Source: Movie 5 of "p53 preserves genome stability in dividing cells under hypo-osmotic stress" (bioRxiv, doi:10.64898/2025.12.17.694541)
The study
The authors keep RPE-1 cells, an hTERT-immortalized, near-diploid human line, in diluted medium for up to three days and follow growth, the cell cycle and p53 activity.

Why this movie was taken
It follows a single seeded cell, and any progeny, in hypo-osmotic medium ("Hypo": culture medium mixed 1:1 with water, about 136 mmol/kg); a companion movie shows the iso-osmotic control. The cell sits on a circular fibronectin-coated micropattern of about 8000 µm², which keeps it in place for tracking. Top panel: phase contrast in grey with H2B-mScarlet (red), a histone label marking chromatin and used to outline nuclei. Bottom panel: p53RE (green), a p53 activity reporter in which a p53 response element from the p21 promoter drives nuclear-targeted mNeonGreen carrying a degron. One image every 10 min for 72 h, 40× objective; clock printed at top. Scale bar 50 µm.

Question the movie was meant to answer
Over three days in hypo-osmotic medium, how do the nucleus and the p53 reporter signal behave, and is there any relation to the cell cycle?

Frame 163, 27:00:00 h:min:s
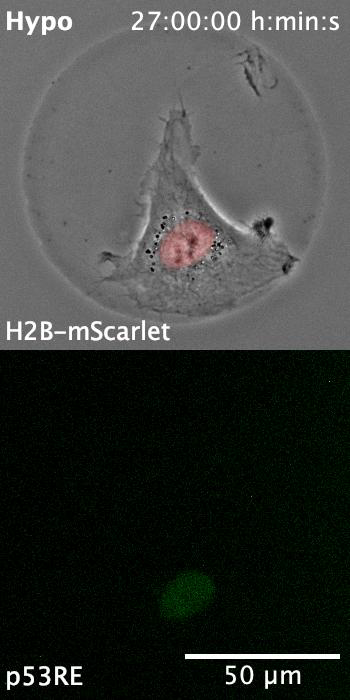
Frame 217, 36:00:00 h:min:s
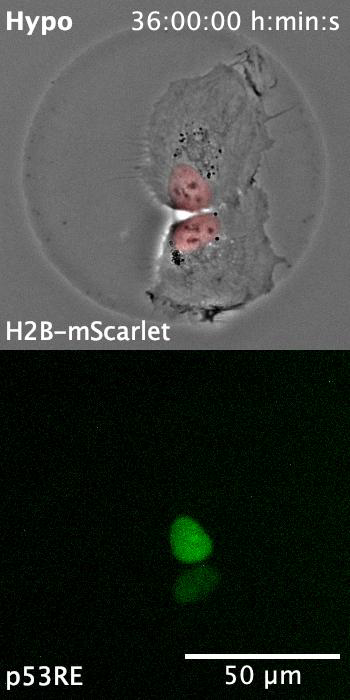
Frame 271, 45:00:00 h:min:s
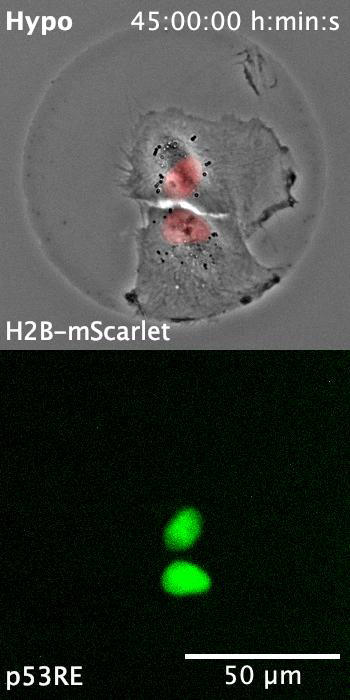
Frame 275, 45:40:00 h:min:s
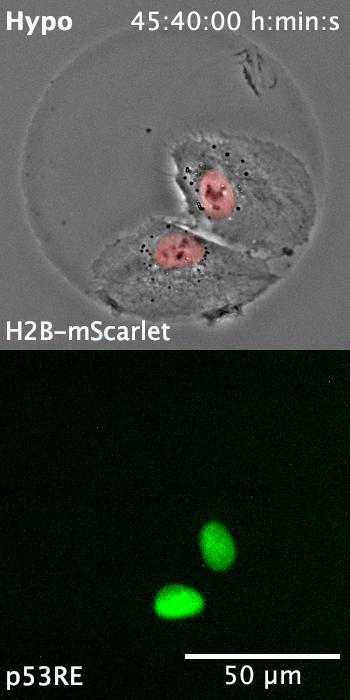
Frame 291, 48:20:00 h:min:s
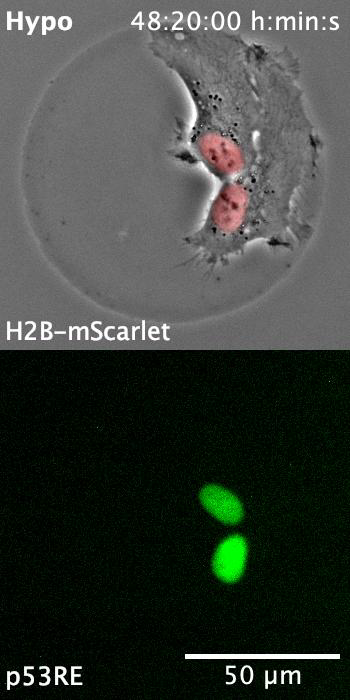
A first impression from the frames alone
P53RE rises before the daughter nuclei stop growing and shrink back. Frames, from earlier area estimates: both daughters expand from about 115 to 150 µm² by 35 to 36 h, much as iso-osmotic daughters do, then fall to about 130 µm² by 38 to 39 h. The first responder's p53RE is already rising from about 32:20, while her nucleus is still expanding. Inference: small nuclear area is unlikely to be the first trigger in this cell; p53 might contribute to the retreat, or both may follow an upstream cause such as altered import or protein dilution. The sisters retreat together despite unsynchronized p53RE, which argues against a simple p53-driven shrinkage.

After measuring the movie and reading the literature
Larger sister nucleus shows p53 signal first
In the one division filmed in dilute medium, the daughter with the larger nucleus (1 of 1 sister pair) raised her p53 reporter first, hours before her nuclear outline shrank; nuclear volume, and the cause, were not measured.

Tests that the causal claim needs and that could not be run: nuclear volume, a second hypo-osmotic division with this reporter, and p53- or stopwatch-deficient cells. What follows is one sister pair.

The first reader said that the p53 reporter rises before the daughter nuclei stop growing, that both then shrink together, and that small size is therefore an unlikely trigger. For the first responder, the order holds. Her nucleus grows from about 121 to 151-155 µm² (0.8 of the mother's 183) and falls to 115-122 µm² by 37-38.5 h. Her reporter creeps up from about 32 h and climbs steeply from 33.7 h, so only the creeping phase precedes the end of growth. The shrinkage also appears in green. Her sister is ambiguous: her total reporter turns up near 35 h, as her area drops, and mainly later while small. So the order is clear in 1 of 2 daughters. Shrinking together is not established, since the order depends on the criterion.

The stronger observation is that the faster daughter has the larger projected nucleus from 33 to 36.5 h, with 2.45 against 0.75 units of total reporter at 5 h. The authors' concentration rule, with my approximate normalization, gives 0.75 and 0.71: it fits the slow sister and is 3-fold low for the fast one. Against my reading, the sisters' implied synthesis is equal by 8.5 h, and area is a weak proxy for volume (r=0.46 in Hypo).

In companions, the reporter turns up during growth or at peak area in 3 of 4 perturbed daughters, and 3 of 4 later retreat. The larger sister leads clearly in CB, not in IPZ. Crowded Iso cells also become unequal late, so inequality is not specific to hypo-osmotic stress.

The paper shows this cell in Figures 5E and S6A. Its means of 134 daughters show area lagging early, the reporter rising at 3-4 h and no retreat, which supports the authors' order at population level. The reader's inference therefore stands, at most, for one daughter. p53 causing the retreat is unlikely, since the slow sister shrinks near baseline reporter.

The retreat may be shape change: nuclei are pressed together at a free edge and partly recover. This mitosis took about 80-100 min, near the 90 min threshold that the authors exclude on averages; that is a lead, not a cause. Unequal p53-pathway state between RPE-1 sisters is known (PMC5364389). What is new is a single pair whose onset order opposes nuclear size; the authors' 67 divisions could test it.

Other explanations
1. Authors' model, small nuclear volume concentrates p53 (about 35% as main driver in this pair; favoured for population means). For: Fig 5F Hypo area falls behind Iso within about 1 h and mean p53RE turns up only at 3-4 h; reporter delay puts true activation earlier, when both nuclei were about 0.55-0.7; slow sister's later rise at small area. Against: faster sister is the larger.
2. Mitotic stopwatch or segregation error, one form of the best reading (about 20%). Seen: condensed by 28:40-28:50, anaphase by 30:20, so about 80-100 min against the 90 min threshold the paper cites; faint red specks between the masses at frame 184. Against: 10 min steps, out of focus, specks may be halo; a shared mitosis does not explain unequal sisters; IPZ cell took about 30 min and still activated. Untested.
3. p53 causes the retreat (about 10%). For: order in the responder. Against: slow sister loses area at 35 h with p53RE 34, near pre-mitotic 30.
4. Retreat is shape change, not volume loss (about 60%; compatible with 1 or the best reading). For: nuclei pressed together at a free edge at 36.3-37.3 h, sister distance 11-14 µm, partial recovery by 40 h, red times area nearly constant. Against: area correlates weakly with sister distance (r=0.13, 0.39).
5. Segmentation artefact (under 10%): red and green agree.

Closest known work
Nearest opened: PMC5364389 (passages). RPE-1 daughters inherit p53-dependent p21; sisters correlate (R=0.81), and in 29% (41/142) of mitoses only one sister has a 53BP1 focus. Same: p53-pathway differences set around mitosis, sometimes unequal between sisters. Differs: no osmotic stress, no sister nuclear size.
PMC8242012 (opened): impaired nuclear-area growth in arrested daughters, but under HYPERosmotic stress, mainly in p53-mutant cells, no p53 timing.
PMC4946878 (not opened, search result): 53BP1/USP28-p53 arrest after prolonged mitosis.
PMC10427377 (not opened, search result): YAP and p53 in confinement.
Left as new: one Hypo sister pair in which the p53RE onset order runs opposite to projected nuclear size. Not seen in 7 searches.

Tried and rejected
Rejected: halo bias of red overlay (green agrees); saturation at onset; identity swaps. Dropped claims: sisters retreat together; p53RE precedes retreat in both CB daughters (only 1 of 2); the model predicts the wrong order of totals (only of synthesis).
Not used: loose-threshold areas of merged nuclei at 36-37 h; incomplete cell-spread masks; early Iso areas (0.31-0.45, faint or rounded nuclei) and Iso p53RE (about 4 counts).
Against Hypo specificity: in crowded Iso Movie 4 a subset of nuclei is strongly p53RE-bright from about 60 h, so unequal p53RE is not peculiar to Hypo. IPZ tracks have gaps after 6 h.

